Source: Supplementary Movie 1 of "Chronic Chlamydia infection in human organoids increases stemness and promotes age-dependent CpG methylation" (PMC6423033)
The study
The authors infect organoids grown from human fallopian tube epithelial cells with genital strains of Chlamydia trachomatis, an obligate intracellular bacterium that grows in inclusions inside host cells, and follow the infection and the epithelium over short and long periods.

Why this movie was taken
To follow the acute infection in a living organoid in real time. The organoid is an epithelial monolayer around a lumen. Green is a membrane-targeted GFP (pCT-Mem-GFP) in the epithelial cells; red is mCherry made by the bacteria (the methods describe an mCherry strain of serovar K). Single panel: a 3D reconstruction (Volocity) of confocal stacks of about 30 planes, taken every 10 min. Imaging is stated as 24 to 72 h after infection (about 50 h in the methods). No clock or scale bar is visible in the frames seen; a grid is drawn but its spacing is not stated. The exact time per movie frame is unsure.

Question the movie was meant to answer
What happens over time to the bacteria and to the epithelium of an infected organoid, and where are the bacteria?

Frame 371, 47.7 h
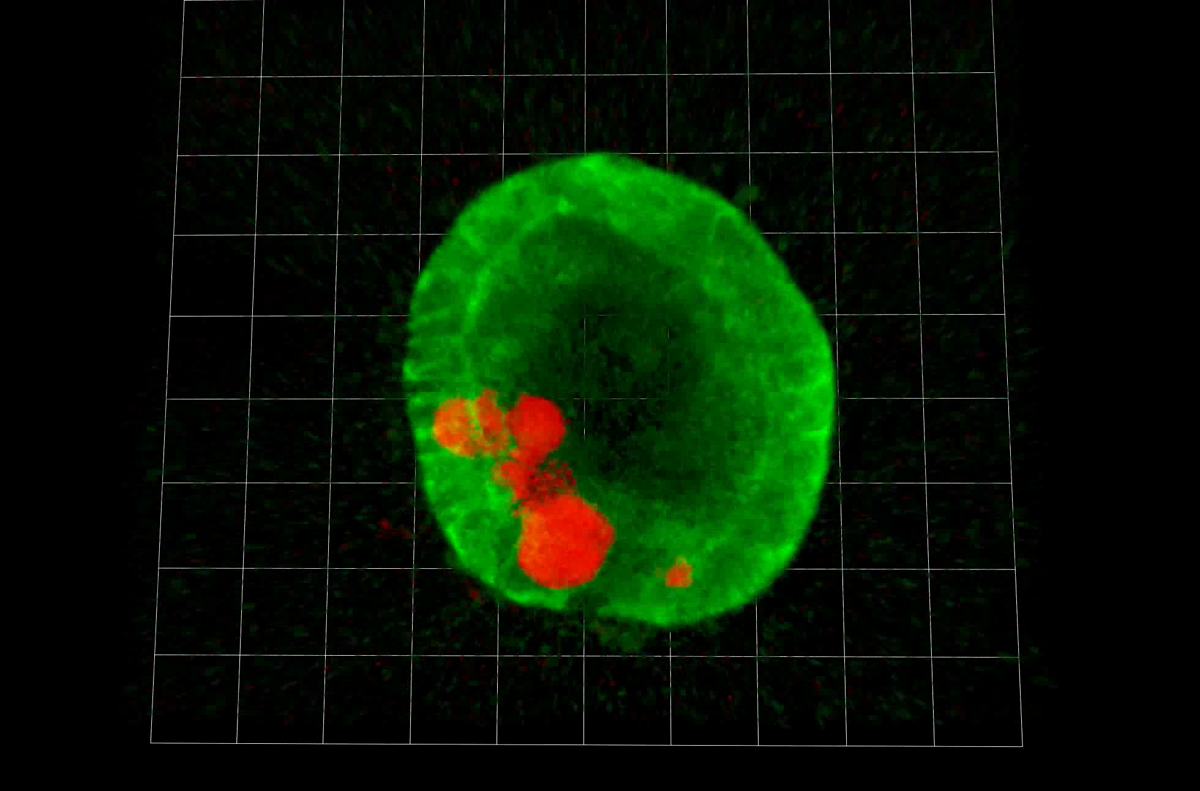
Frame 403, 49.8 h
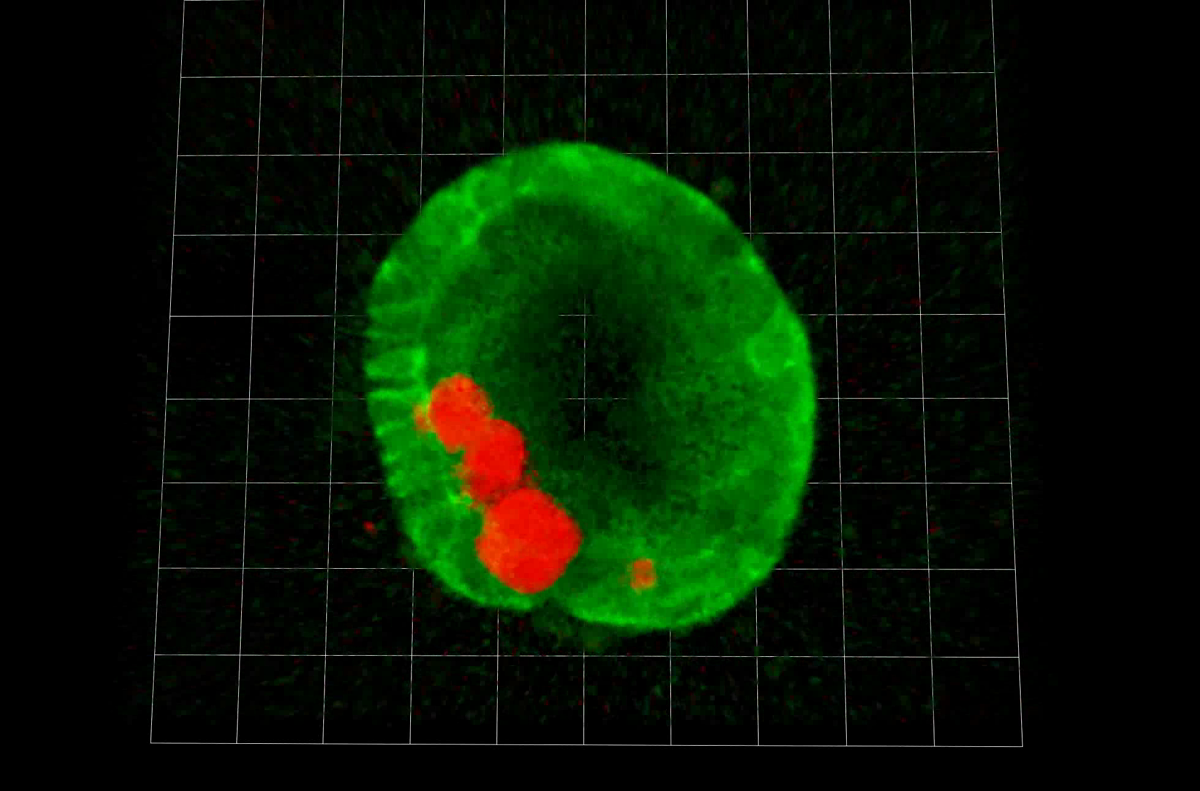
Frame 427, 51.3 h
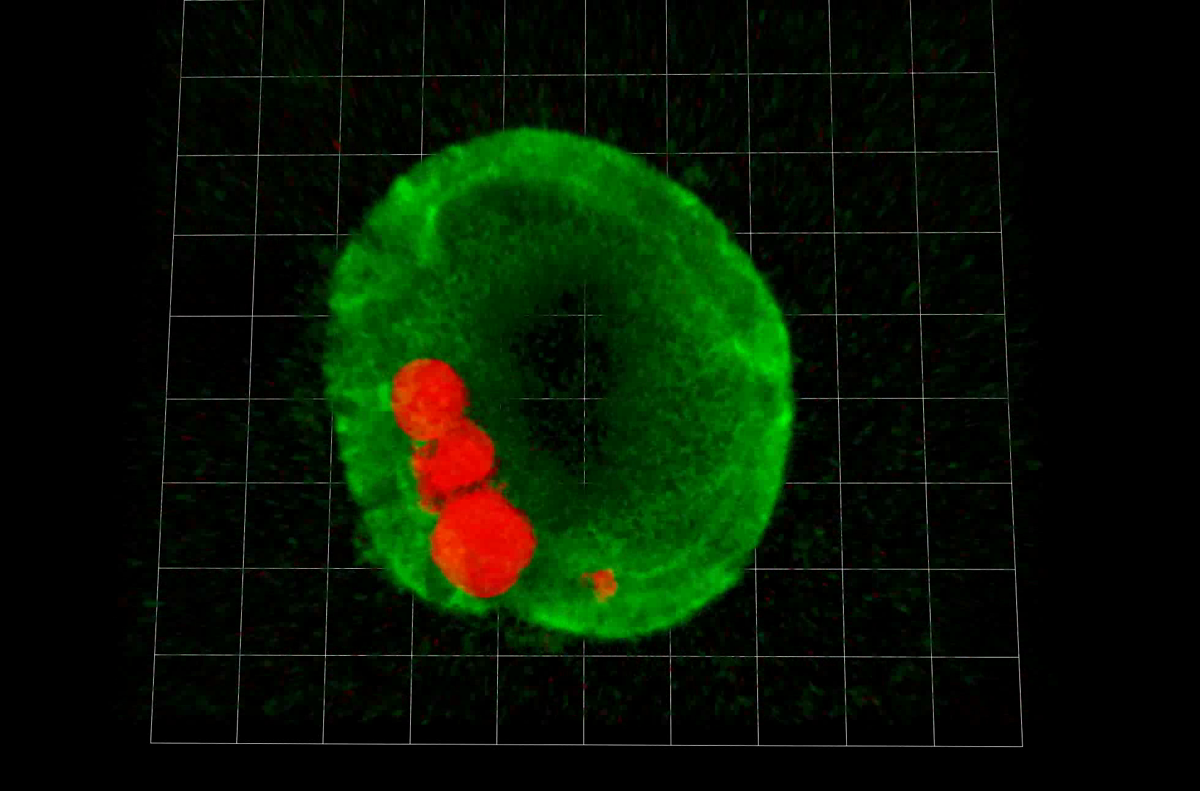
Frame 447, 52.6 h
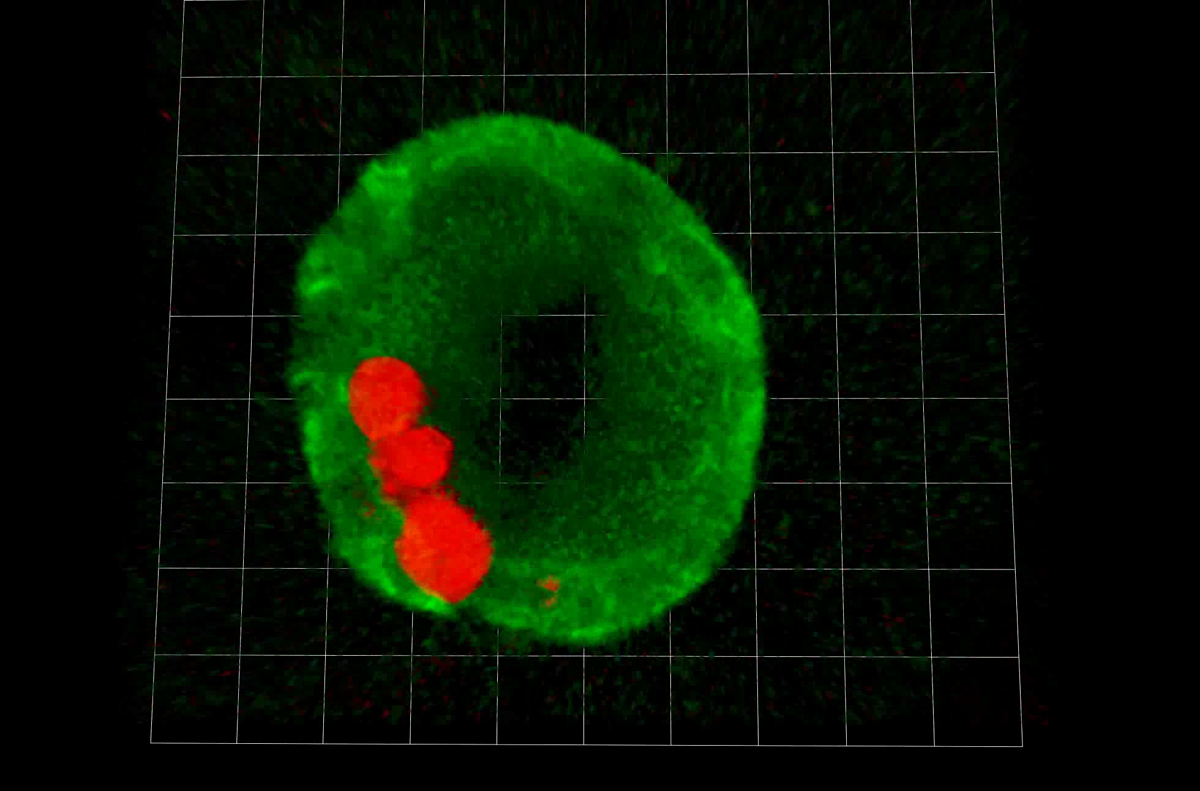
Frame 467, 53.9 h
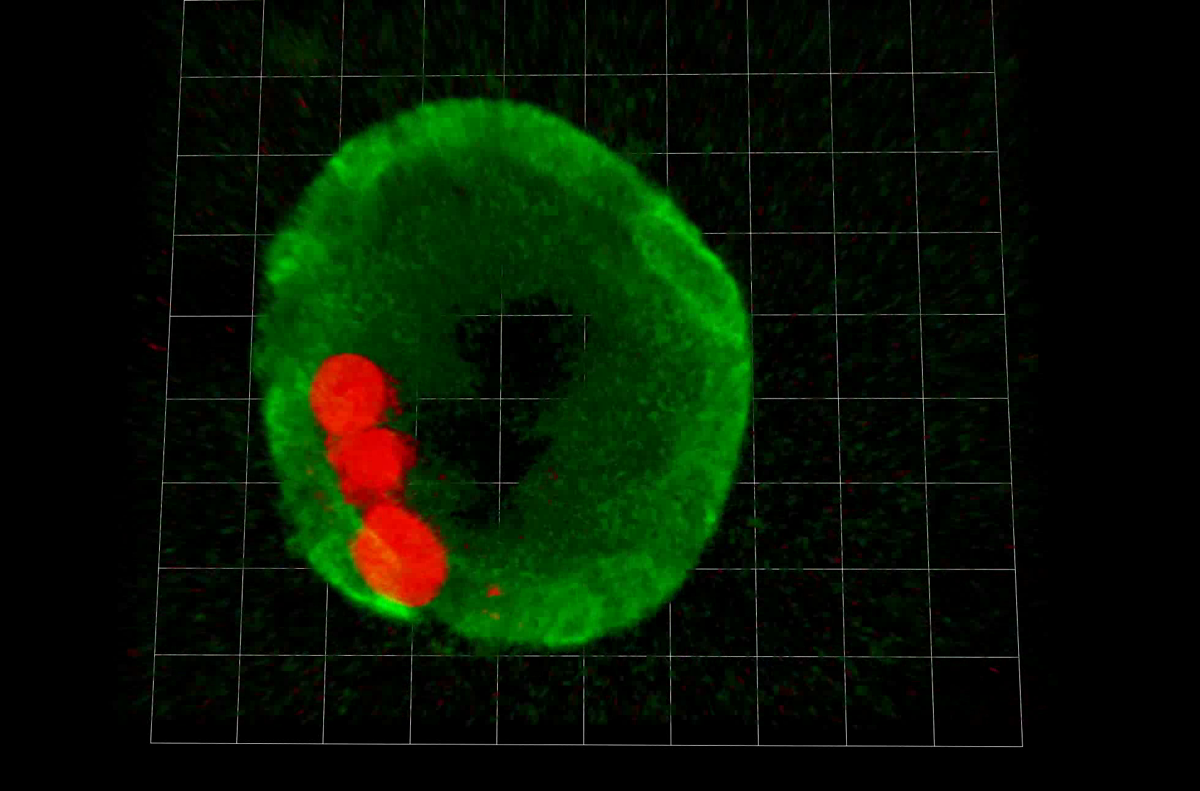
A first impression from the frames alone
A membrane-GFP line crosses an infected body a few hours before it shifts lumenward, twice. Seen: a GFP line splits the flank cluster from about 45.5 h, and by 49.8 h nearly all its mCherry is on the luminal side. A similar line crosses the largest inclusion from about 53.3 h, roughly parallel to the wall, and vanishes in the step in which that body jumps lumenward. The notes treat these as separate events. Inference: the line could be a collar or neck of neighbour membranes closing around a body that bulges past the apical border. The slow flank transfer and the abrupt jump would then be one process with different release speeds. In other epithelia, neighbours form such a contractile ring during extrusion (established knowledge).

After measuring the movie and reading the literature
Line across inclusions is probably the ordinary apical border
In one organoid, a green line seen across two bacterial inclusions before they end up in the hollow centre is most simply the existing inner border of the cell layer: it outlasts the bacteria's exit in both cases and was there before them in the one case where that could be checked.

The test that would settle this, the depth of the line relative to each inclusion, needs the original stacks and could not be run. Nor is there an actin or myosin signal, or a second organoid. All counts are of two bodies in one organoid.

The first reader saw a membrane-GFP line cross two inclusions before each moved lumenward, and proposed a collar of neighbouring cells. The line is there in 2 of 2 bodies. At the flank, basal mCherry grows to 2460 px at frame 367 and is gone at 409. The largest body moves about 48 px between frames 505 and 509.

The line does not behave as a structure that forms for the exit. At the flank it is the apical border of a row of columnar cells from at least frame 191; basal mCherry first appears at frame 251. Prior presence could not be shown for the largest body. In 2 of 2 the line outlasts the exit: at the flank it holds its depth of 53-70 px, and at the largest body it lies 53-54 px from the basal edge before the jump and 53 px after. Only the overlap with red ends. A convincing neck is seen in 0 of 2; the flank shows dips of at most about 10 px.

Several measurements lean the other way. Line contrast on the flank body exceeds that 42 px above it, although it was as high there before red arrived. Contrast over the largest body rises to 56 just before the jump and halves after it; thickness dips to 47 px at frame 507. Loss of basal red at the flank is not matched by luminal gain in a window that clips the body, so transfer across the line is not quantified, and the red could be two inclusions.

I therefore commit to the ordinary apical border at about 0.80 for these two bodies, with a tightening collar at about 0.15. What drives either exit, and whether both are one process, is untested.

The paper reports the displacements as stepwise extrusion, and Fig. 1c shows the flank body straddling the wall and then luminal. I found no mention of the line. Purse-string closure is described in other epithelia and infected colon organoids, and RhoA-dependent exit of Chlamydia in single cells.

The Fig. 1c stamps suggest two movie frames per 10-min stack, so the brief's intervals are about 1.3 times too short (by eye).

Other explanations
1. Contractile collar of neighbours (first reader). For: gradual flank exit with slight notches at frames 395-401; contrast rise before the jump; higher contrast on than beside the flank body. Against: line outlasts exit in 2 of 2 and predates red in 1 of 1 checkable; convincing neck in 0 of 2; no actin or myosin marker. About 0.15; a border that also tightens is included here and not excluded.
2. Host cell's own membrane or a septum between two inclusions. For: flank red is on both sides from about frame 275-291, and basal loss is not matched by luminal gain. Against: line runs beyond the body and stays after it. About 0.04 as origin of the line; that the flank red is two inclusions is not excluded.
3. Rendering or blending artefact. Against: line persists over tens of stacks and moves with the wall; frame 507 is not a simple mixture of its neighbours (explained variance 0.25). About 0.01 for the line; projection may account for its overlap with red.
4. Two unrelated exit mechanisms: neither supported nor excluded, n = 2.

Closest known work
Nearest: PMC6423033 (source, passages opened): same movie and same displacements; no mention of the line found. Left as new: only the detail that the apical border stays in place while red disappears from its basal side (2 bodies).
PMC10066035 (passages opened): virus-infected cells extruded apically from human colon organoids, with states like purse-string extrusion; different pathogen, staged by staining.
PMC7810754 (passages opened): purse-string and lamellipodia in MDCK apoptotic extrusion; has the actin evidence missing here.
PMC6560402 (passages opened): chlamydial extrusion in HeLa cells needs RhoA and abscission proteins; single-cell exit, not neighbour closure.
PMC6284022 (one passage and abstract): CT228, MYPT1 recruitment and extrusion.
PMC7456808 (passages opened): C. trachomatis in murine endometrial organoids; ruptured inclusions, no extrusion line in the passages read.
PMC11998495 (abstract only): shedding of measles-infected airway cells.

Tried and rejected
Blend test: frame 507 not an obvious fade. First tracking of the largest body failed; redone by distance transform, whose wall-edge alignment clips in many frames, so fixed-coordinate profiles were used. Those lock on to the basal edge at frames 465-473; rows ignored. Neck test was not calibrated on a known neck and cannot see narrowing in depth. Line sampled along its axis: too noisy. Mass balance across the flank line does not close because the luminal window clips the body; so 'drains across' is not claimed. Depth cannot be read from the rendered view.

